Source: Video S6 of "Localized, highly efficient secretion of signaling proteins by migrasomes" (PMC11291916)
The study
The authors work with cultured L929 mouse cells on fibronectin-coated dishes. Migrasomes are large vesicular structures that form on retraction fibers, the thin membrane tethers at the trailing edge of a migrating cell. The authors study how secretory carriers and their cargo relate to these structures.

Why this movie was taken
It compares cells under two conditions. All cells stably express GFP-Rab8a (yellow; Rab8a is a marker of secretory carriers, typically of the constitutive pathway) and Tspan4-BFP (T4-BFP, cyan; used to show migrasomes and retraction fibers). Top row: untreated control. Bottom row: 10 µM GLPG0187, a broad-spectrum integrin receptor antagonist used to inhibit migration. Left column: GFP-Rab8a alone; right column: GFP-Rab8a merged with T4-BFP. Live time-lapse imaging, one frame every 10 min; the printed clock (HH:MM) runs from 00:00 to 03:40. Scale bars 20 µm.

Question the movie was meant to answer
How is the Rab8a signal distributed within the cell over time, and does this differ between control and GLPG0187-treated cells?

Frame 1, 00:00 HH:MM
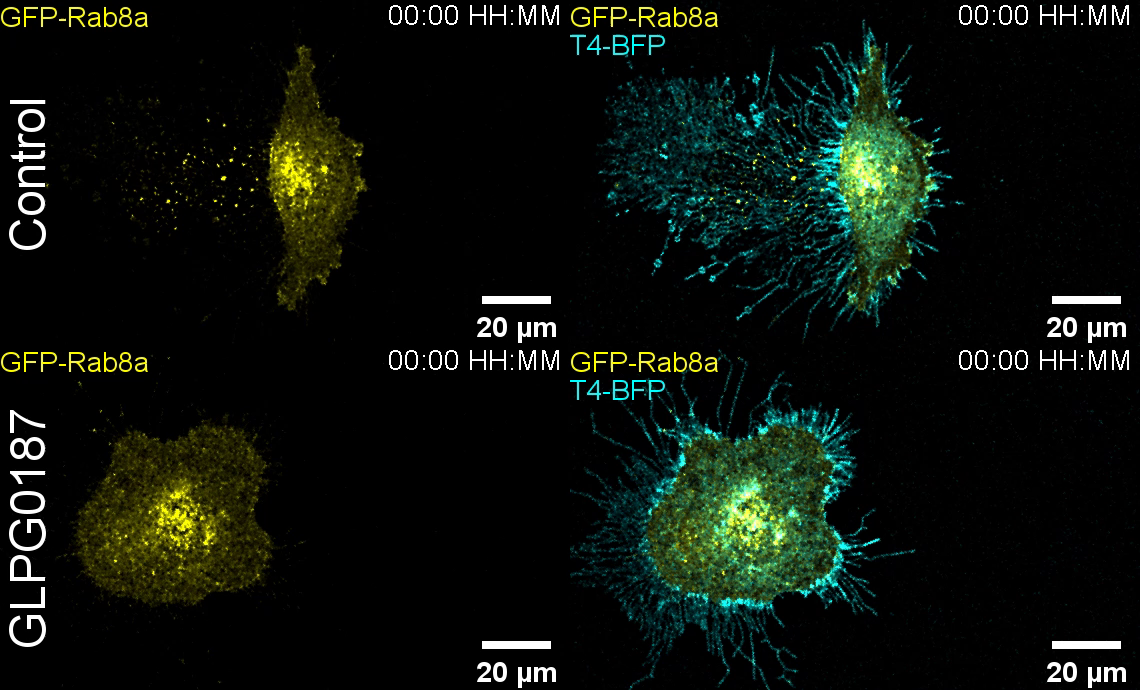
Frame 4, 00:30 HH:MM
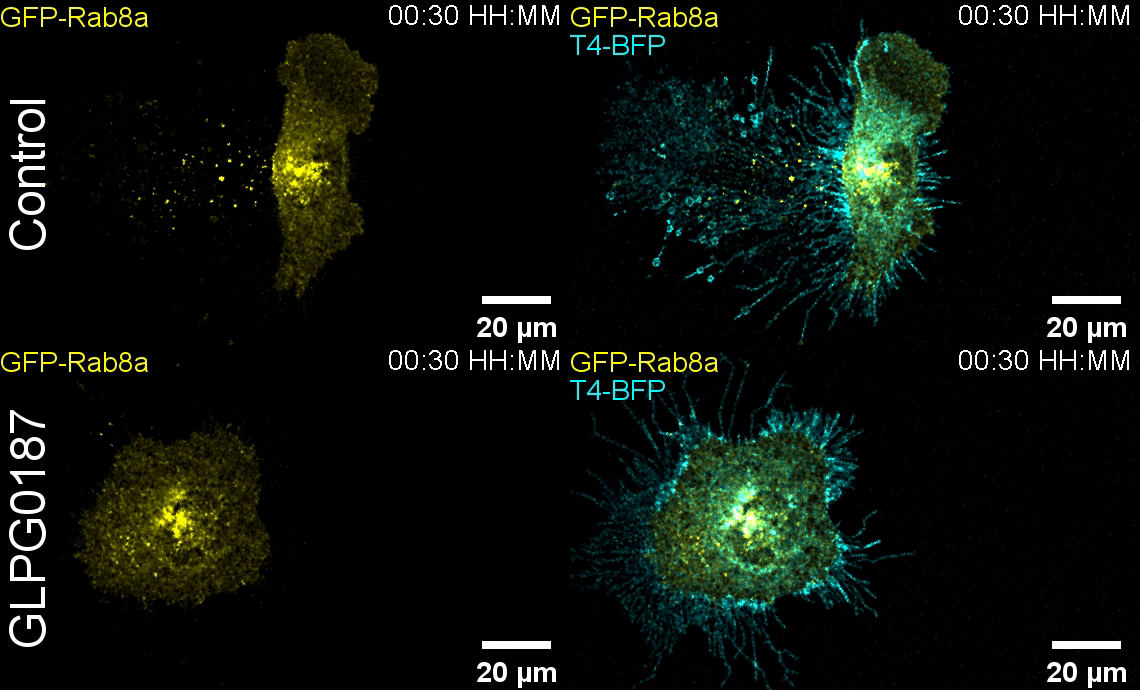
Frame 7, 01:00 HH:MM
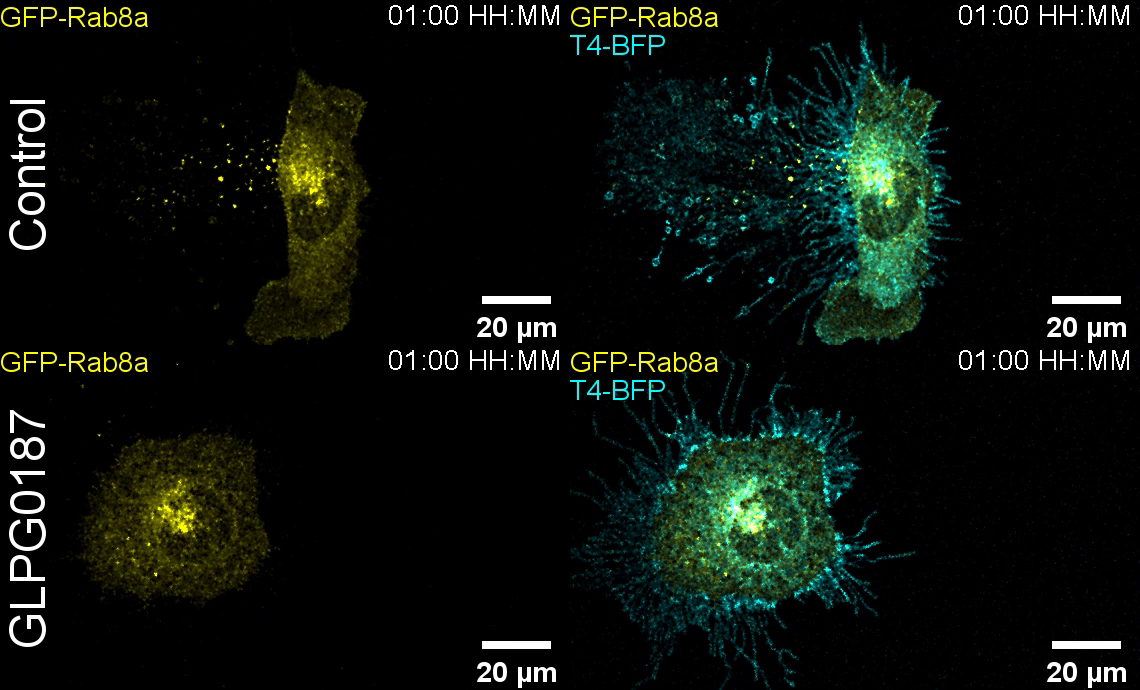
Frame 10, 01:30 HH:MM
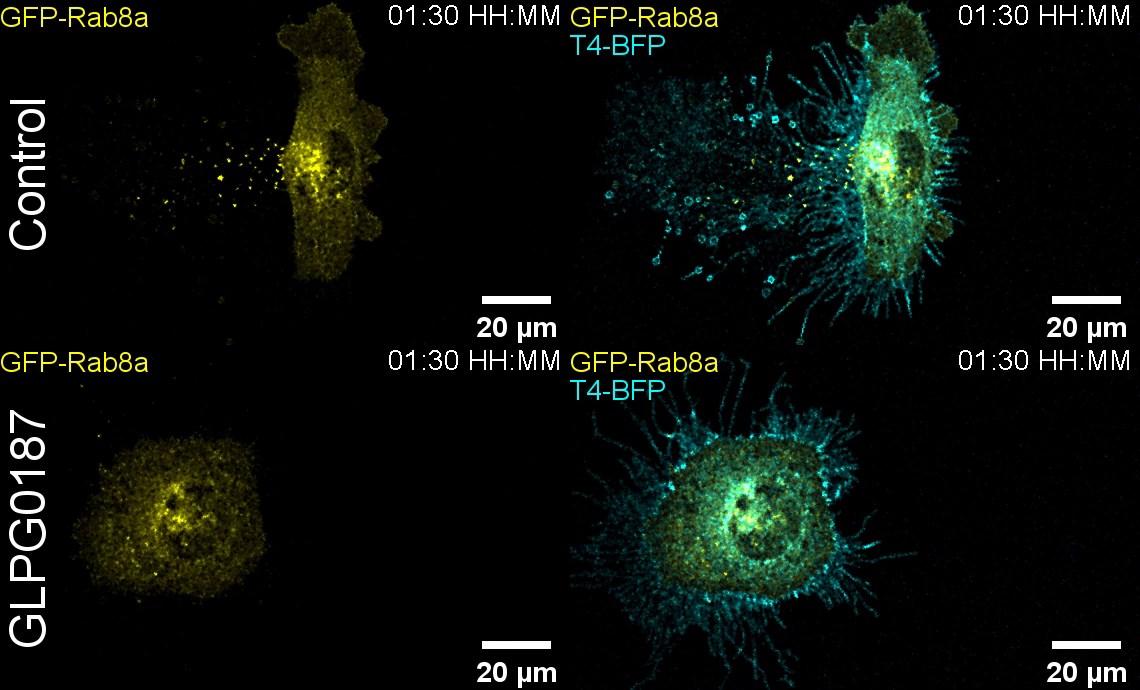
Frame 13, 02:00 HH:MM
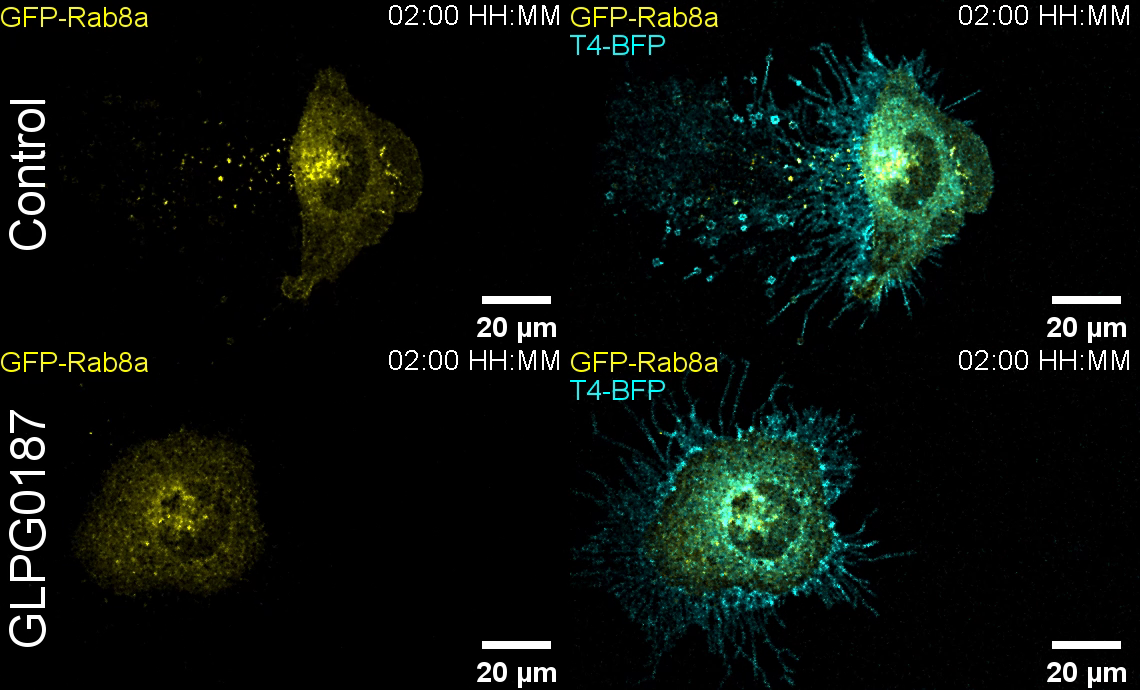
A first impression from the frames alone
Rab8a puncta and large T4 rings are largely separate populations with different layouts. Seen: many of the clearest T4 rings flank the Rab8a lane and show no detectable Rab8a, while most lane puncta have no bright T4 swelling. Earlier counts put about a third of puncta on or beside a T4 spot from 02:00, above chance but a minority. Inference: there may be two kinds of trailing structure, Rab8a-positive carriers or remnants and Rab8a-negative migrasomes, or one kind seen at different stages, with Rab8a lost after fusion. If only a central subset receives carriers, migrasomes left by one cell would differ in content according to where they formed.

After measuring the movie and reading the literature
Rab8a beads centre the trail; some become migrasomes
Behind one migrating cell, bright Rab8a beads lie mostly in a central lane while membrane swellings (migrasomes) form across the whole trail, yet the two are not separate populations, because 8 of 15 swellings seen to grow started at a bead.

What cannot be settled comes first. This is one cell, with no volume marker, z-stack or cargo, so the cause of the pattern is untested. A test of whether Rab8a is lost because a migrasome swells came out against a specific link: bright puncta kept 0.38 of their signal at growing sites and 0.39 elsewhere.

The layout is real. Rab8a puncta lie in a central lane in line with the perinuclear Rab8a cluster, while Tspan4 swellings cover a wider fiber field. Of 64 round T4 bodies, 12 of 20 in the lane and 3 of 44 on the flanks hold bright Rab8a. The narrowing survives stratification by distance along the trail and by T4 brightness, without hand-drawn limits.

The flank rings are mostly Rab8a-poor, as the first reader said. Averaging brings out faint rims, but only 5 of 31 flank bodies exceed equally T4-bright membrane, so the rims may be ordinary membrane Rab8a or bleed-through.

The two are nevertheless not fully separate populations. Of 15 T4 bodies that grew during the movie, 8 started on a Rab8a punctum, against 1.7 expected nearby. The other 7 had no bright precursor, and most puncta never swelled: 13 of 66 did. At five of the eight sites Rab8a fell to about a third or less, at three it held at 0.58 to 0.88. Conversion was not a feature of the lane (7 of 49 lane puncta, 6 of 17 flank). Counts of puncta without T4 are soft because colour compression damages T4 under bright puncta.

A similar lateral band appears in the Rab11a movie S7 and the Myo5a movie S3, one cell each, but not in the Myo5a movie S5. The paper's still images show puncta scattered over the trail without an obvious lane, which weighs against generality.

My reading, an inference, is a single trailing system with uneven carrier supply: swellings form widely, and carriers enter mainly the central fibers. Focus or thicker cytoplasm behind the cell centre remain possible.

The source paper already prints the temporal half with VAMP2 and Myo5a, and its Fig. S2a shows Rab8a on unswollen fibers beside a Rab8a-poor ring. Rab35 puncta also precede migrasomes. What is left is the lateral pattern and a Rab8a count, not described in the passages I read or in my searches: a modest lead to test in many cells.

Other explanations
1. Two structure types, Rab8a-positive and Rab8a-poor (about 15%). For: 7 of 15 growers had no bright precursor, most puncta never swell, and flank rings are not above T4-matched membrane (5 of 31). Against: 8 of 15 growers began at a punctum.
2. Stage only, no lateral difference (about 10%). For: paper Figs 1a, 2h, 3d. Against: the lane survives distance stratification; growers such as (43,188), (33,208), (196,223) stay Rab8a-poor from before T4 growth.
3. Focus, or thicker cytoplasm behind the cell centre (about 15%). No z data and no volume marker, so not excluded; T4 bodies look sharp in both zones.
4. Bleaching, bleed-through, encoding. Bleaching may contribute to Rab8a dimming everywhere. Bleed-through may make the faint flank rims. Neither makes the bright lane. Compression spoils T4 under bright puncta but not growth seen at Rab8a-free sites.

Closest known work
PMC11291916 (source, opened): nearest. Same: carrier or motor punctum first, swelling later (VAMP2 Fig. 2h, Myo5a Fig. 3d), and Rab8a-positive fibers beside Rab8a-poor rings (Fig. S2a). Left as new: the lateral lane, and the 8-of-15 count for Rab8a. PMC10397319 (opened, passages): Rab35 puncta precede and grow into migrasomes; a formation-site factor, not a carrier, and no lane in the passages read. PMC11625823 (opened, passages): Rab8a and Rab11a carriers in monocyte migrasomes, unfused carriers can remain; no lateral map in passages read. PMC11473597 (review, opened, passages): cites the source result; nothing on position found. PMC9950420 (abstract opening only): two-stage Tspan4 model.

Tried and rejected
Rab8a rims as a property of flank migrasomes: withdrawn, 5 of 31 above T4-matched positions. Rab8a dimming caused by or specific to swelling: not supported. Complete separation of the populations: rejected by 8 of 15 growers. Central lane favours conversion: not supported, 7 of 49 vs 6 of 17. Stage drift up to about 2.6 px early, corrected. Lane in S5: not significant.

